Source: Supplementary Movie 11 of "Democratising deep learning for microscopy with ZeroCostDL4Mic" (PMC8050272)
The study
The authors provide cloud notebooks that let non-coders train and apply deep learning networks to microscopy images, and try them on several kinds of data.

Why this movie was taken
To show notebooks used one after another on live migrating DCIS.COM cells (human breast line) expressing lifeact-RFP, which labels actin. No nuclear dye is shown: the nuclear image is computed from actin by the pix2pix network. StarDist then detects nuclei in it, and TrackMate links them over time. Six panels. Top: lifeact-RFP input (black-red-yellow-white scale); "Fake sir-DNA" (pix2pix output); merge (actin magenta, predicted nuclei green) with a boxed ROI. Bottom: StarDist prediction (white objects on black); automated tracking (coloured lines); enlarged ROI with local tracks. The paper describes spinning-disk confocal imaging of such cells, ×20 objective, one picture every 10 min. The printed clock runs from 00:00 to 15:10, read as h:min. Scale bar 100 µm.

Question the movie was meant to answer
How do the cells move over time, and how do the predicted nuclei, detected objects and tracks relate to the actin images?

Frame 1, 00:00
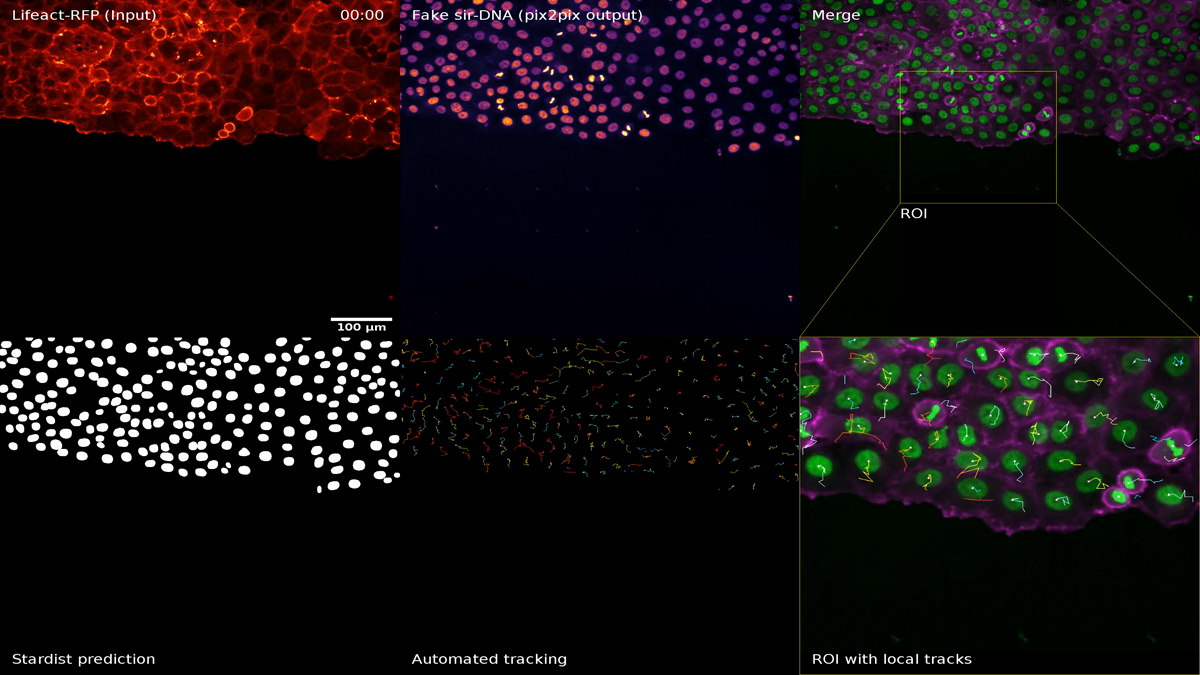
DCIS.COM breast cells form a cohesive epithelial sheet that ends at a free edge facing open, cell-free substrate. In each cell, actin lies in a cortex beneath the membrane and along contacts, where in epithelia it couples to cadherin junctions and transmits force between neighbours. At a free edge, sheets like this normally advance as border cells push out actin-rich lamellipodia and followers move with them. The movie asks how each cell contributes, using nuclei that were never stained: pix2pix infers them from lifeact-RFP, so they are predictions of position and shape, not measurements of DNA.

At the start the sheet is continuous, more tightly packed on one side, with broader, dimmer cells on the other. Low actin-lined bulges suggest that border cells are already protruding, though one frame cannot show advance. Many cells seem to be dividing at once: about fifteen condensed predicted nuclei, some paired, lie mostly in the denser half. Near the edge, a large round cell with a bright cortex has a bar-like one, suggesting metaphase, and two small round cells pressed together are probably new daughters. Deep on the denser side, an actin-bordered area about 110 by 70 µm has no contacts crossing it, so it may be one giant cell. Most other cells receive one predicted nucleus and one StarDist object; faint predicted specks on bare substrate have no cell and mostly go undetected. Tracks already drawn at 00:00 must include later positions, so they are not past movement.

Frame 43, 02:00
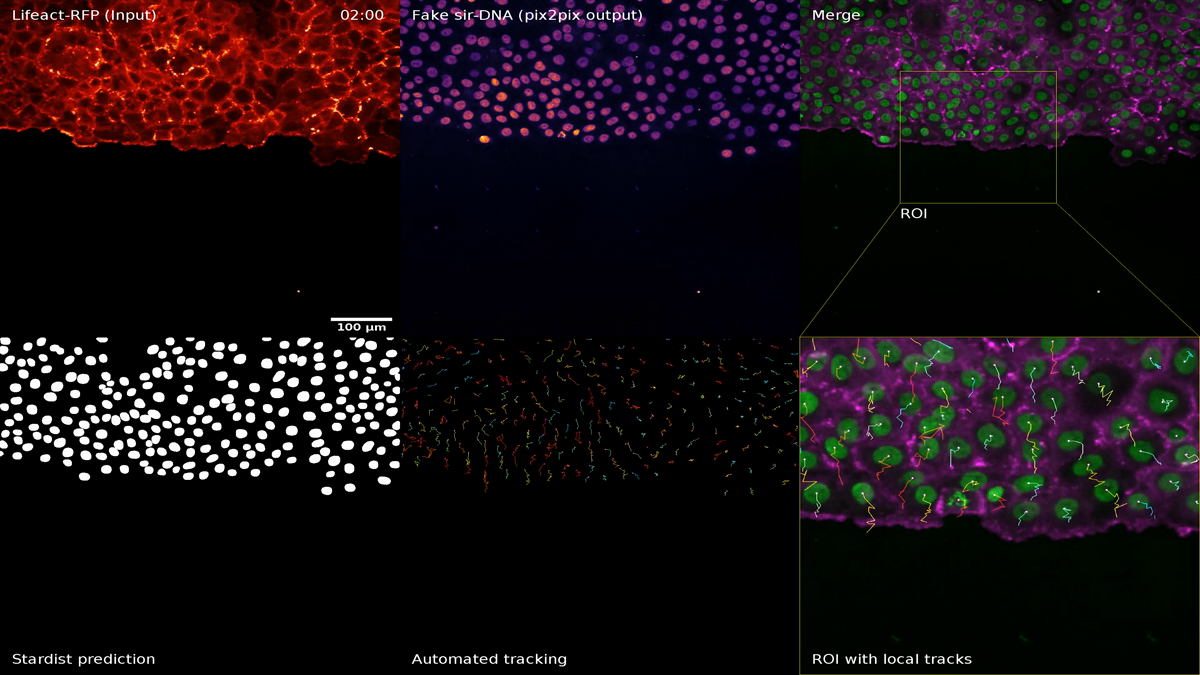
The sheet begins to advance while staying cohesive, but movement is still regional. Over two hours the free edge gains 18-19 µm along the denser side, about 5 µm along the middle, and almost nothing in the concave cleft beside the broader lobe. Lifeact lines the low bulges of border cells, fitting lamellipodial protrusion restrained by neighbour contacts. Nuclei on the denser side move edgeward together, about 16 µm in the front rows and 11 µm deeper in, whereas nuclei among the broader cells move only about 2 µm. Followers thus move mainly where the border moves, probably through junctional pulling plus crowding from behind.

A burst of division subsides. The suspected metaphase cell gives way to two daughters by 00:30, a nearby round cell becomes a pair by 01:00, and condensed predicted nuclei fall from about fifteen to one or two by 01:40. Daughters flatten back into the sheet.

Lifeact also brightens in spots at contacts, including an arc around one dark cell deep in the sheet, perhaps reflecting junctional remodelling or tension. The possible giant cell keeps its actin border. Beside it, StarDist loses a patch of nuclei where actin persists and predicted nuclei fade, more likely a prediction failure than cell loss.

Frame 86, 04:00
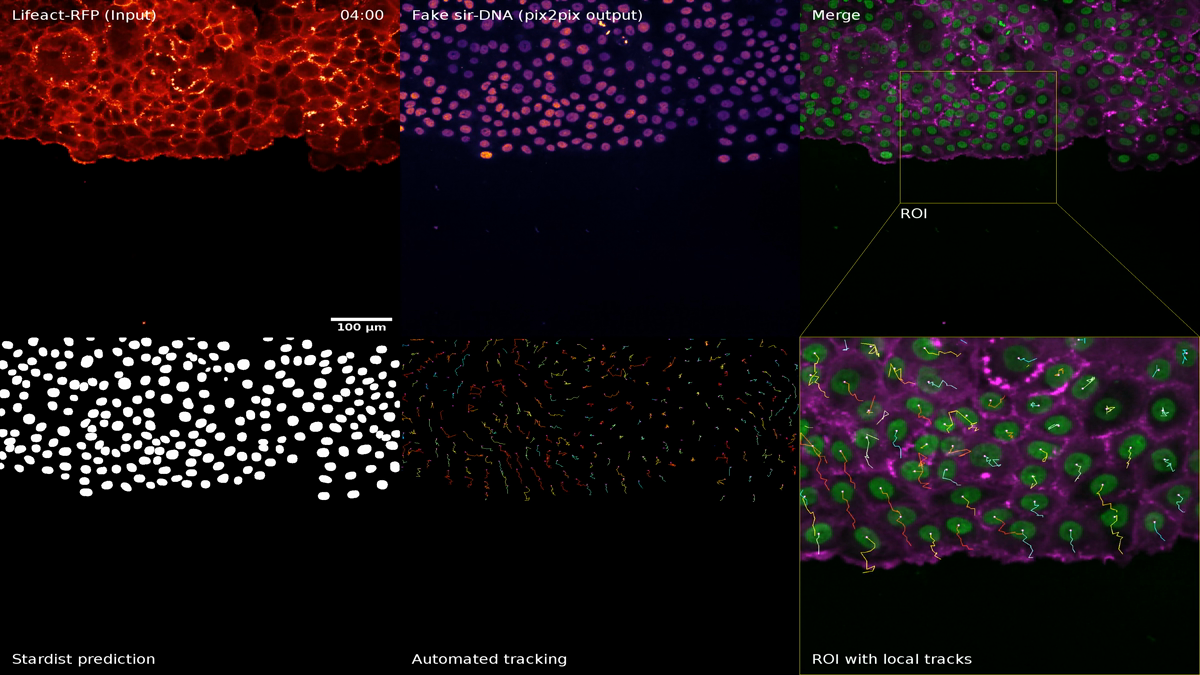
The sheet keeps advancing as a cohesive front, and its edge is evening out except at the cleft. Border cells on the denser side and in the previously lagging middle gain about 18-26 µm in two hours, the broader lobe about 10 µm, and the cleft floor only about 3 µm, so the main front is catching up with the lobe and leaving the cleft behind. The notch in the ROI border has closed, fitting neighbours spreading together with their junctions intact. Lifeact still rims the low bulges, and no cell breaks away.

Coordination fades with distance from the moving border: nuclei on the denser side travel about 19 µm edgeward in the front rows but 9 µm deeper in, and deep broader cells hardly move. The arc of bright lifeact spots persists around one cell with an ordinary predicted nucleus, so it is probably junctional actin; nothing shows that cell leaving.

Division accounts for new small StarDist fragments deep in the sheet: a rounded cell with a bar-like predicted nucleus at 03:20-03:40 gives two separate bars by 03:50, and a neighbour follows at 04:00-04:10. StarDist recovers nuclei in the lost patch, supporting a prediction failure.

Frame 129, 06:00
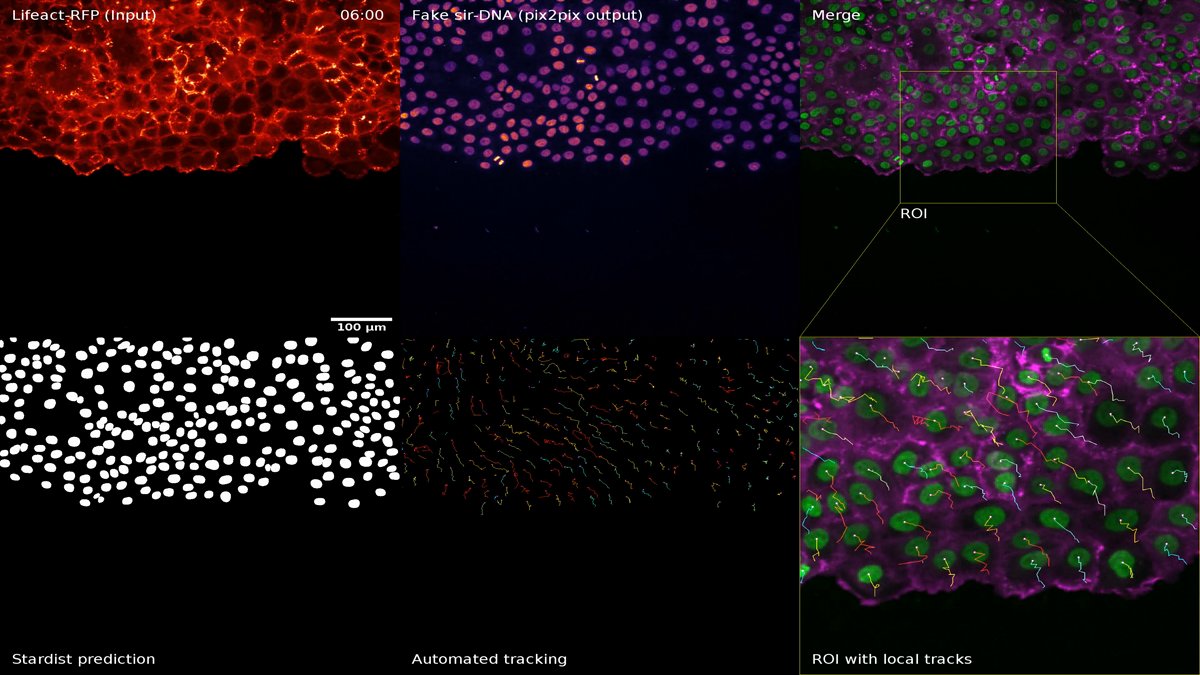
The sheet keeps advancing while its movement turns oblique. The main front gains about 18-20 µm and the broader lobe about 10 µm, so the front nearly draws level. The front's flank also spreads sideways, narrowing the cleft beside the lobe, whose floor now moves too, by about 15 µm. Front-row nuclei in the middle of the sheet go about 14 µm edgeward and 10 µm sideways toward that cleft, while those on the denser side still head nearly straight for the edge. Followers probably align with neighbours pulling toward the free space in the cleft.

Division continues behind the edge: an actin-rich cell in the ROI has a compact, bright predicted nucleus at 05:00-05:20 that becomes two by 05:30 and pales by 06:00. A bright pair of bars at the front at 06:00 is probably another mitosis.

The cell inside the deep actin arc also divides. Its predicted nucleus condenses at 05:10, forms a bar at 05:20-05:30 as the cell rounds up with a bright cortex, and is two bright masses by 06:00. The cortical actin is therefore better explained by mitotic rounding (PMC7423972) than by a ring squeezing out a dying cell. A second cell beside it is rounding with a bar-like nucleus at 06:00.

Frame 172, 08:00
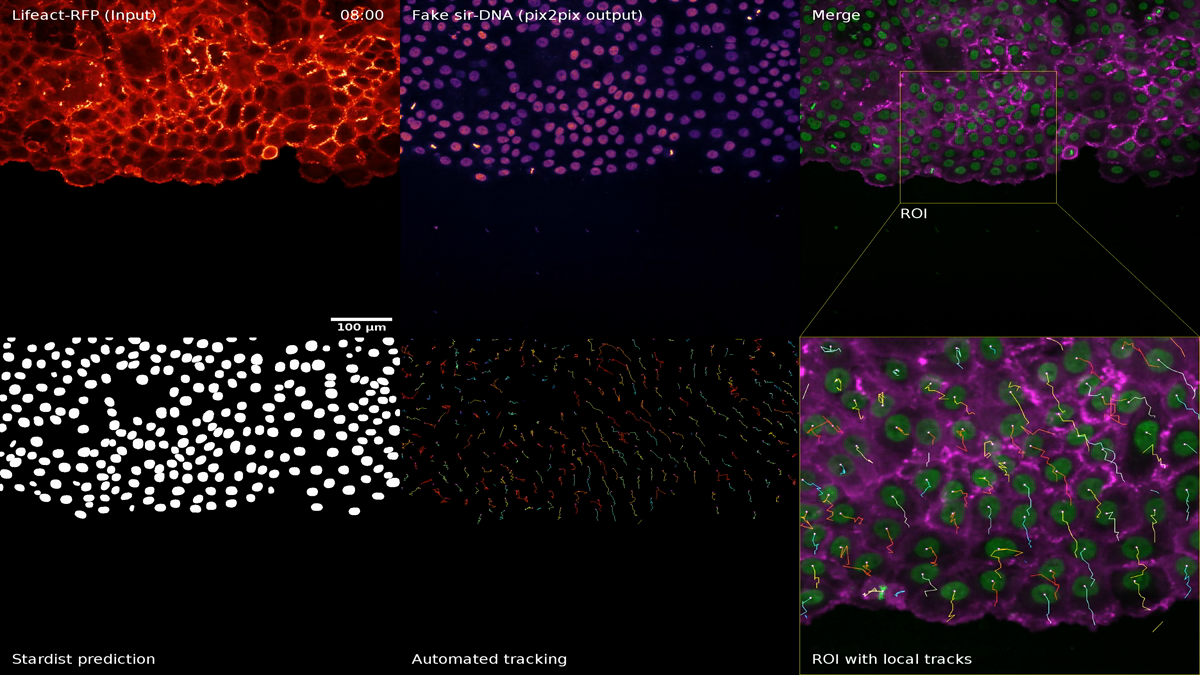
The sheet keeps advancing at a similar pace, and its movement is now most oblique. The ROI border gains about 17 µm, the recessed denser end about 23 µm and the lobe about 12 µm. Follower nuclei in the middle travel about 10 µm edgeward but 14 µm sideways, away from the denser side, while their front rows go more directly, 17 µm edgeward and 11 µm sideways. Broader cells beyond the cleft share the slant, so pulling toward the cleft cannot be the whole explanation; crowding from the denser side may contribute. The cleft stays open and its floor lags about 60 µm behind the main front.

Two border cells are in mitosis. On the cleft's flank, one has rounded up with a bright cortex and a bar-like predicted nucleus. In the ROI border, another compacts its predicted nucleus at 07:20, rounds up and holds a narrow bar from 07:40 to 08:00, also suggesting metaphase; StarDist shrinks or drops it.

The deep actin cluster loosens into a bright network around several small cells. One keeps a compact, bright predicted nucleus until about 07:40, so delayed division or death remains open. From 06:50, StarDist gaps lie over the possible giant cell and a second, dimmer one beside it, where contacts are absent, not over lost ordinary cells.

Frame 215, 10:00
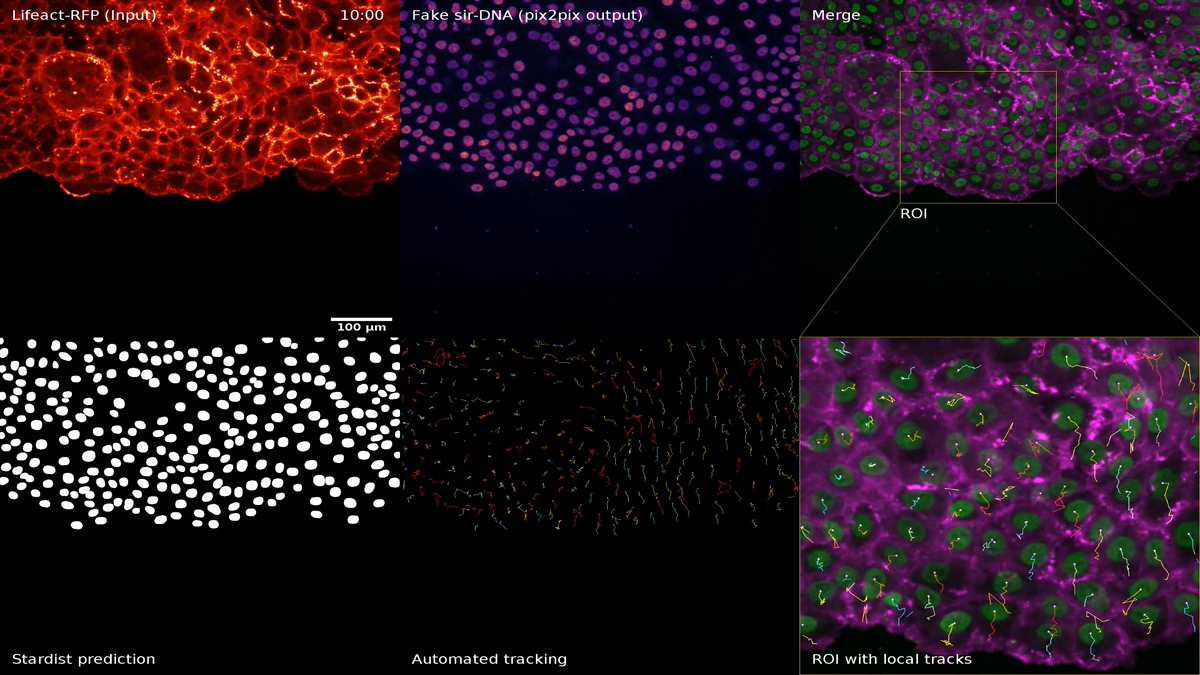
The sheet keeps advancing, and the middle rows now swing from oblique to straight, edge-directed movement. Their front-row nuclei move about 22 µm nearly in parallel; broader cells follow many rows deep but still slant, about 14 µm edgeward and 12 µm sideways. Deep cells on the denser side almost stop advancing. Border cells gain about 14 µm at the denser end and 22-26 µm in the middle, and the cleft floor, until now the laggard, gains most, about 28 µm. Concave edges of epithelia can close by purse-string contraction rather than crawling (PMC12527913), but this movie does not separate the two. Lifeact also brightens along contacts among the broader cells, so these junctions may carry more force, though brightness alone does not measure tension.

Both mitotic border cells divide. The one on the cleft's flank is two small round cells by 08:40, which then flatten into the border. The ROI cell's bar splits by 08:10-08:20, leaving two daughters with adjacent nuclei by about 09:00.

Deep on the denser side, the area outlined by actin since the start is now a rounder, distinct ring 100-120 µm across. About five or six predicted nuclei cluster inside with no contacts between them, so it is probably a multinucleate giant cell, as occur in tumour cell lines (PMC5923373). A low dome remains possible because a single plane cannot show height.

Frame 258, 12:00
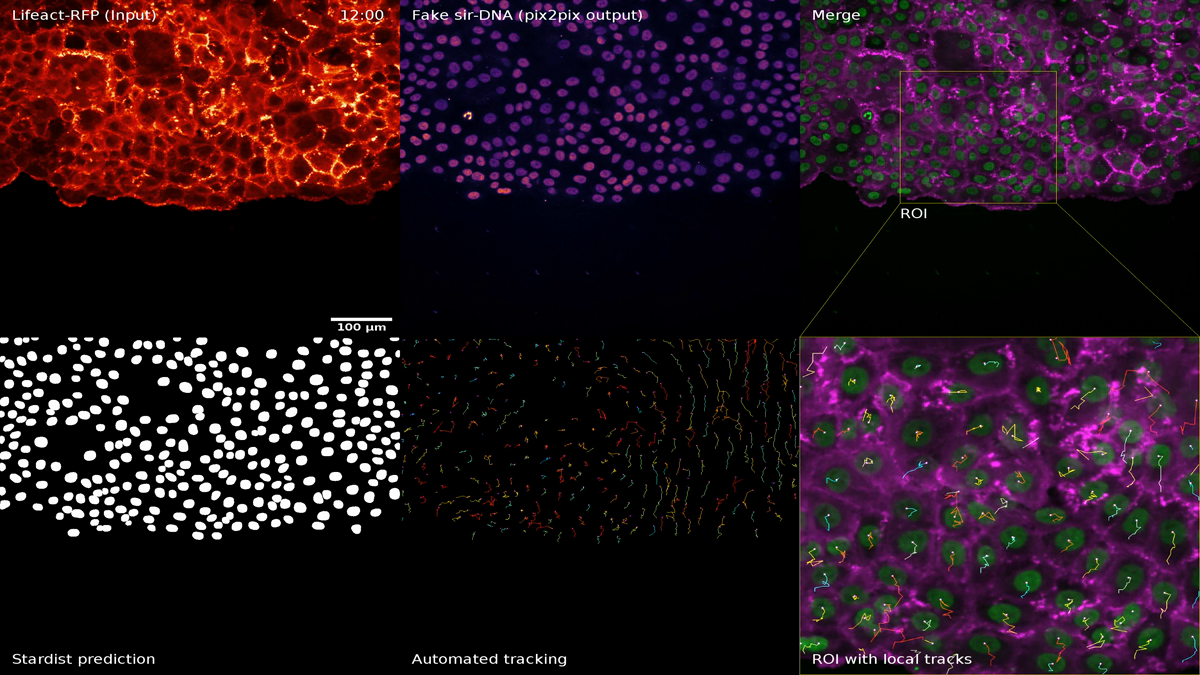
The sheet evens out its front: border cells beside the broader lobe nearly fill the cleft, whose floor advances about 36 µm, while the main front gains only about 15-20 µm, at or slightly below its earlier pace. Among the broader cells, front and deep rows alike move about 25 µm edgeward, nearly in parallel, and lifeact stays intense along contacts. Together these fit followers coupled through junctions to cells spreading into the gap. In the middle, followers slow to about 11 µm, and deep cells on the denser side make almost no net advance. Most of the advancing border has left the fixed ROI, so its local tracks now describe followers.

Division explains an actin-dense spot deep in the ROI. Two cells round up there at 10:20 with bright cortices. One has paired bright bars and ends with two bright nuclei by 11:10-11:20; the other holds a bar to 10:40 and its outcome is less clear. A third cell, nearer the cleft, goes from a bar at 10:40-11:10 to two nuclei by 11:20. StarDist reduces these figures to fragments.

The probable giant cell's actin border stays bright at its rear and one flank while its edge-facing side fades, fitting uneven remodelling of its contacts. The largest new StarDist gaps lie over it and its dim neighbour, so they are probably missed nuclei.

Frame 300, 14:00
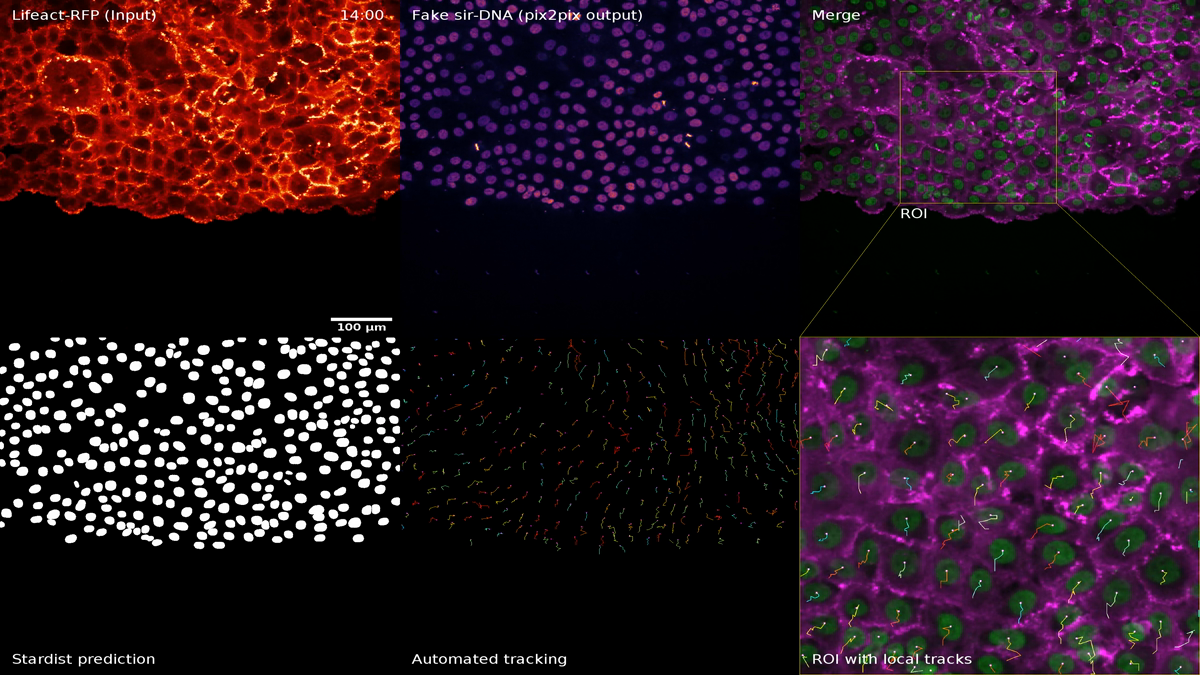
The sheet keeps advancing without breaking up, and the broader cells remain its fastest part. Their deep rows move about 28 µm edgeward in two hours, nearly in parallel and faster than the lobe border ahead, which gains about 16 µm; the main front gains about 18 µm. Followers may therefore be pressing up behind the border as well as being pulled, though nuclear density behind the edge has stayed about the same. Coordination also returns on the denser side: deep cells that had almost stopped now make about 7 µm, and from about 13:00 they and the ROI cells slant toward the recessed border at the denser end, which gains about 22 µm. They probably share traction toward space still open there.

The giant cell's edge-facing actin border brightens again by about 13:00, so its outline persists roughly 100 µm across while its contacts remodel. It has no visible internal contacts, which favours a single cell over a ring of many.

Division continues. Just ahead of the giant cell, a rounded cell with condensed predicted chromatin at 12:00 becomes a bright pair by 12:30-12:40 and two small nuclei by 13:00. At 14:00 a newly rounded border-side follower shows a metaphase-like bar, and another cell near the broader side has two separated bars, suggesting anaphase. StarDist refills one large gap, supporting missed nuclei rather than cell loss.

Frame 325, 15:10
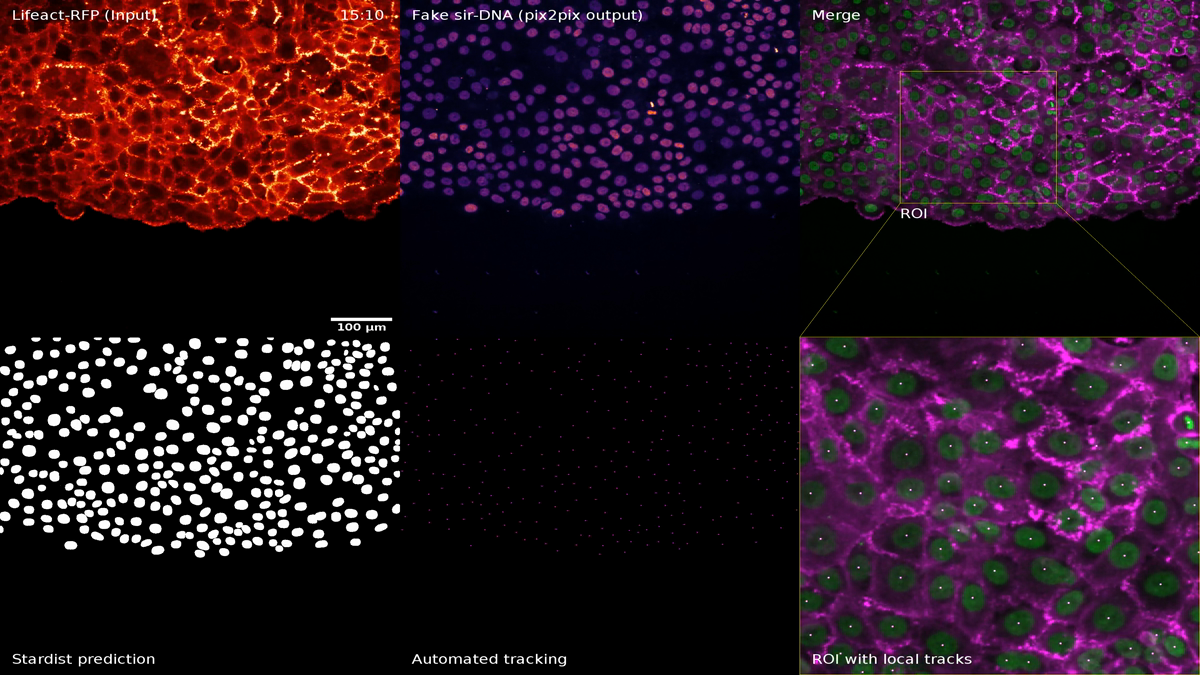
The sheet ends the movie still advancing as one cohesive front. Its edge gains roughly 11 µm in 70 minutes, close to the earlier pace, with lifeact still lining the low bulges of border cells. Follower nuclei keep moving, about 15 µm edgeward among the deep broader cells and more obliquely, toward the denser end, on the denser side.

Division continues within the sheet without breaking the surrounding contacts. In one follower at the side of the ROI, cortical actin forms a bright, round shell around a compact, bar-like predicted nucleus at 14:30-14:50; by 15:00 the cell has pinched into two, each with a bright mass, and by 15:10 an actin-rich contact separates the daughters. This is metaphase followed by cytokinesis, with the cortex that normally stiffens in mitosis (PMC7423972) rounding the cell. The metaphase-like follower seen at 14:00 holds two nuclei by 14:40, and a third cell near the broader side goes from a bar at 14:40 to two masses by 14:50-15:00. The DNA is still inferred, so pix2pix probably uses the mitotic actin shape.

The probable giant cell's actin border persists but is less continuous, fitting contacts that keep remodelling. Intense contacts among the broader cells persist too.

The tracks shrink to points because they draw only future positions, up to about 100 minutes ahead, so the cells have not stopped.

